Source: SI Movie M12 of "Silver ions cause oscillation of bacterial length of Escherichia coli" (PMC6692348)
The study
The authors film live Escherichia coli exposed to silver ions (Ag+) by time-lapse microscopy, measure the length of single cells over time, and compare them with untreated cells and with a simple mathematical model.

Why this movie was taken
It is a small crop showing a group of five bacteria lying side by side, so that neighbouring cells in the same field can be compared. The strain is K-12 Δhns carrying a plasmid for H-NS fused to mEos3.2, but the imaging is phase contrast, with no fluorescence: bacteria appear dark on a grey, noisy background. Cells were given 60 µM Ag+ (AgNO3) and placed on a 1% agarose pad with the same Ag+ concentration, at room temperature, under a 100X objective with autofocus. Frames were acquired every 8 s, in experiments of about 12 h; the time step and total duration of this file are not stated. Acquired pixels were 160 nm, but the crop may have been rescaled. The black bar at top left is not explained.

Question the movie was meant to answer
How do the length and appearance of each cell change over time, and how do neighbouring cells compare with one another?

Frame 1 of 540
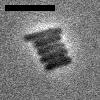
Five *Escherichia coli* lie flank to flank on the agarose, and they have already been given 60 µM Ag+, so this is an early treated state rather than an untreated baseline. Each rod is a dense cytoplasm packed with protein, ribosomes and nucleoid, held inside an inner membrane, a thin peptidoglycan wall and an outer membrane. Normally, ion pumping and retained solutes keep the cytoplasm under turgor, which stretches the wall while new peptidoglycan is inserted along the sides; the cell lengthens at nearly constant width, then divides.

From other work, Ag+ enters through porins, binds thiols, inhibits respiratory enzymes, makes the membrane leaky and disturbs DNA and its bound proteins. Cell length tests whether growth and turgor survive this, and phase darkness roughly reports how much dense material each cell retains.

All five still appear rod-shaped and phase-dark, so none has obviously lysed or emptied. The outer cell with one pole projecting past its neighbours looks longest, and the two cells at the opposite end look darkest. The paler middle cells may be less dense, but phase shading within a tight cluster could do the same. No division constriction can be resolved, and growth cannot be judged from one frame.

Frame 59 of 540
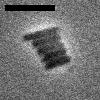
The five cells are not elongating: none has clearly gained length, divided or pushed its neighbours apart, so the Ag⁺-treated group looks growth-arrested or very slow. Growth needs turgor, energy and wall-precursor supply together, and Ag⁺ damage to respiration and membranes could probably limit all three.

The long outer cell is slightly shorter. Within about the first 30 frames it loses roughly 5 to 8% of its length, then holds; its projecting pole draws in a little, while the opposite pole draws in and looks fainter. Some lost turgor would let the stretched wall relax in this way, but focus settling early in the recording could also trim a faint pole, so the cause is open.

The two cells at the opposite end remain darkest and lose no more than a few per cent of length, so they have not lost their dense cytoplasm. The paler middle cells also stay rod-shaped, with no sign of lysis. Room-temperature growth is slow anyway, and the frame interval is unknown, so arrest is not yet proven.

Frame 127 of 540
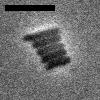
The five cells remain arrested or nearly so: none lengthens clearly, constricts or divides, and their poles keep their places relative to one another. Growing cells would press on their neighbours and shear or buckle the row, so the unchanged packing suggests that little new wall is being inserted.

The long outer cell holds the slightly reduced length it reached early, about 5% below its start. Its far pole is fainter at some moments than others, but the cell neither regains its first length nor shrinks further, so whatever shortened it has stopped. At the end away from that cell's projecting pole, a notch between the second and third cells becomes easier to see. Slight retraction or rounding of those poles could open it, but so could sharper focus, and neither cell is measurably shorter.

The two cells at the far end stay darkest, while the long cell is paler along most of its body. Shading by a cluster should affect both outer cells alike, so some difference in density or focal height is likely. All five retain dense contents, which argues against lysis but does not show viability.

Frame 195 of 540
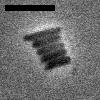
The five cells stay arrested. Each keeps its length and its place in the stack, with no constriction and no neighbour pushed aside, so wall insertion is still too slow to detect. The Ag⁺-treated cells are not visibly shrinking either. The cross-linked peptidoglycan can hold a rod shape even without metabolism, so an intact outline does not show that turgor or respiration persists.

The clefts between the staggered poles, on the side of the long cell's projecting pole, look sharper now. Slight narrowing of deflating cells could open them, but their clarity comes and goes with focus, so this is not yet an event.

The first three cells look denser at their poles on that side than along their bodies, most clearly in the second cell. Optical shading within the cluster should lighten the centre but leave both poles dark, so a slight tilt or uneven cytoplasm may contribute. The pattern was already faintly present, so it is not clearly a new Ag⁺ response. The last two cells remain darkest, without lysis.

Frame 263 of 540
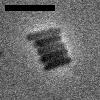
The long outer cell stops being stable. From about frame 205 its body begins to pale, and for roughly 20 frames the cell is longer rather than shorter: both poles move outward, adding about 8% to its length. From about frame 228 it reverses. The projecting pole draws back steadily past its old position, while the opposite pole settles near its earlier place, leaving the cell about 8% shorter than before the event and with roughly half its earlier mid-body contrast.

Extension together with paling would fit a swelling step, with water entering and diluting the cytoplasm as Ag⁺-damaged membranes lose control of ions. Later shortening would then fit leakage of solutes and material, falling turgor and elastic recoil of the wall. Plasmolysis at the projecting pole could add to the retraction, but water loss alone should darken the cell, so the cell is probably losing or diluting its contents.

The change belongs to this cell and not to focus or pad drying: the second cell keeps its length and becomes slightly darker, and the last cell stays dark and is, if anything, 4 to 5% longer. The fourth cell also spans about 6% more late in the interval, its pole on the long cell's projecting side moving outward. None constricts, divides or fully empties.

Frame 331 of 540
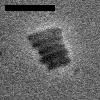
The last cell, until now the dark, stable reference, collapses lengthwise in a short event. Around frames 280 to 300 its pole on the long cell's projecting side retracts sharply and its body pales; its opposite pole then draws in as well, by nearly as much, over the rest of the interval. It ends about 14% shorter and is now paler than the fourth cell, though it keeps much of its density. A fairly sudden loss of ions and some cytoplasmic material, with the wall recoiling as turgor falls, would fit; retraction at both ends makes simple sliding or tilt of one pole less likely.

The long cell does not shorten further overall. Its projecting pole draws in until about frame 290, then moves slightly out again, while its body continues to pale until about frame 300.

The second cell lengthens late in the interval, by about 7%: both poles move outward from about frame 310, and its body pales. This resembles the long cell's brief extension and suggests swelling rather than sliding in the stack, although the cause is not reported by phase contrast. The third cell darkens and shortens by about 3% around frames 260 to 290, which could be water loss concentrating its contents.

Neighbours sharing the same Ag⁺ thus change at different times, perhaps reflecting uneven uptake or envelope damage. None divides or empties.

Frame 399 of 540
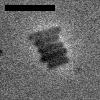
The second cell reverses from extension to shrinkage. From about frame 335 both poles draw in, the one away from the long cell's projecting pole somewhat further by the end, and the cell becomes about a sixth shorter than at its peak and about 10% shorter than before it lengthened. Its body pales through the same interval. This is the order already seen in the long cell: a brief lengthening with paling, then retraction. It fits a leaking cell that first swells and then loses turgor, so that its wall recoils. A pale gap opens beside the third cell as the pole withdraws.

The long cell resumes shortening, losing about a further 6%, mainly as its projecting pole draws back after about frame 350. The last cell also goes on shortening by about 6%, now with both poles creeping inward, which is slower than its earlier collapse.

The long cell and the second cell are now paler than the other three, suggesting that they have probably lost more cytoplasmic material. The third and fourth cells keep their lengths and stay dark. All five keep some dense contents and rod shape; the damage is uneven from cell to cell, with no division or burst.

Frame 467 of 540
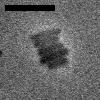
The second cell loses much of its remaining density in a short step. At about frames 436 to 447 its whole body pales, until it is close to background along much of its length, while its pole on the long cell's projecting side stays somewhat darker. It had been shortening until then; as it pales its visible ends move slightly apart again, though such faint poles are hard to trace. A sudden increase in leakage through an Ag⁺-damaged envelope, perhaps with brief swelling, would fit, and the darker pole could hold condensed or aggregated contents.

The long cell's mid-body does not pale further, but its projecting-pole end, until now its densest part, fades gradually. That pole also draws inward for a further loss of about 7% of the cell's length, while the other pole hardly retreats, so its shrinkage continues.

The last cell also shortens by about 6% with both poles moving in, yet remains denser than the pale pair. The third cell keeps its length and density. The fourth begins to lengthen slightly toward the end of the interval. The walls still hold rod shapes despite this uneven loss; no cell divides or bursts.

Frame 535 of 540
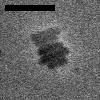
The fourth cell, dark and steady in density until now, suddenly lengthens and pales. Within about 20 frames, around frames 465 to 485, both its poles move outward, the one away from the long cell's projecting pole most, so that this tip juts beyond its neighbours. The cell gains about 7 to 10% in length while its body loses some phase density, then shortens slightly but stays longer than before. No new wall growth is likely at this speed. Lengthening with paling again suggests swelling as the membrane loses control of ions and water, although a redistribution of contents within the envelope could look similar.

The second cell goes on shortening by roughly 8%, from both ends, and the long cell by about 3%, mainly from its projecting pole. Both fade only a little more, and the second cell's projecting-side pole becomes less distinct, which weakens my guess of a stable condensed deposit there.

The last cell hardly changes, and the third becomes slightly darker. The third, fourth and last cells remain much denser than the long and second cells, so the boundary between the second and third separates two clearly different states. A general loss of focus should not pale only one pair, although tilt could. The peptidoglycan could still hold the pale cells' outlines after turgor is lost, so shape does not show survival. None of the five divides or visibly bursts.

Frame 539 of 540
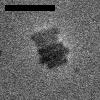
The five cells do not change measurably over these last few frames. The long cell and the second cell stay pale but distinguishable from the agarose, and their poles move no more than the frame-to-frame flicker. The long cell does not fade further, so its very pale look in my last note was not the start of sudden emptying. Both cells probably keep some dense material inside their envelopes after a partial loss.

The third, fourth and last cells stay packed together and darker, although the last is paler than it began, so the contrast between the two groups persists across successive frames and is not a momentary focus fluctuation. A lasting tilt of the pale pair could still exaggerate it. Over the whole movie no cell divides. The long and last cells end about a quarter shorter, the second about a sixth shorter, the third almost unchanged, and the fourth about 15% longer after its late extension. These changes come at different times, some within a few tens of frames, consistent with uneven envelope failure, brief swelling, leakage and turgor loss. Phase contrast cannot tell whether the dense cells are still alive.

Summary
*E. coli* lengthens when turgor stretches its peptidoglycan wall and new wall is inserted. In other work, Ag⁺ enters through porins and makes membranes leaky (PMC8281304), and it binds thiols and inhibits respiration, which should starve growth and lower turgor. Here five already-treated rods lie flank to flank. Through about frame 200 they neither elongate nor divide, apart from a small early shortening of the long cell. Then the cells change one at a time. The long cell lengthens briefly and pales from about frame 205, then retracts from about frame 228. The last cell collapses and partly pales around frames 280 to 300. The second lengthens near frame 325, shortens afterwards, and pales sharply near frame 440. The fourth lengthens and pales slightly around frame 475. The long and last cells each lose about a quarter of their length and the second about a sixth; the third changes by a few per cent, and the fourth ends about 15% longer. Membrane failure with brief swelling, then leakage and elastic wall recoil, probably explains this. The time step is unstated: at about 80 s per frame (12 h in all) the first retraction falls near 5 h, and at 8 s per frame near 30 min.

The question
The movie answers largely. The long, second and last cells shorten (compare frames 1, 331 and 539); the third hardly changes; the fourth is longer after its late step (compare frames 455 and 500). Lengthening is not steady growth: it comes in brief episodes, and no cell divides. Appearance also diverges: the long and second cells become pale, the last loses about a third of its contrast but stays darker than they are, the fourth pales slightly, and the third darkens. Neighbours sharing the same Ag⁺ therefore respond at different times and in different ways. Each event changes one cell while neighbours hold, so focus alone does not explain them, but faded poles blur the lengths of the palest cells. Without untreated cells here, the movie cannot show that Ag⁺ caused the changes, nor whether dense cells are alive.

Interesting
1. Brief lengthening accompanies paling before shrinkage. The long cell gains about 8% and the second about 7% before each retracts; the fourth gains 7 to 10% late and has only begun to relax. Water influx through a failing membrane could swell and dilute the cell before larger contents leave. Fairly sure of the pattern, unsure of the cause. A membrane-potential dye, quantitative phase imaging and a cytoplasmic fluorescent protein could test the order.

2. Retraction differs between poles. The long cell withdraws mostly from its projecting pole, about four times as far as from the other. The last cell starts at one pole, but both end up retracting similarly, and the second shortens from both. Poles may differ in age, adhesion or envelope damage, or the cytoplasm may plasmolyse at one end. Moderately sure. Separate wall, membrane and cytoplasm labels, with known pole age, would distinguish these.

3. The third cell darkens mainly around frames 260 to 300, while shortening by about 3%. Water loss may concentrate its cytoplasm. Less shading by fading neighbours is a weaker explanation, because the second and fourth cells beside it were not yet fading. Low to moderate confidence. Quantitative phase imaging of isolated and clustered cells, with propidium iodide or Ag⁺ washout to check viability, would help.

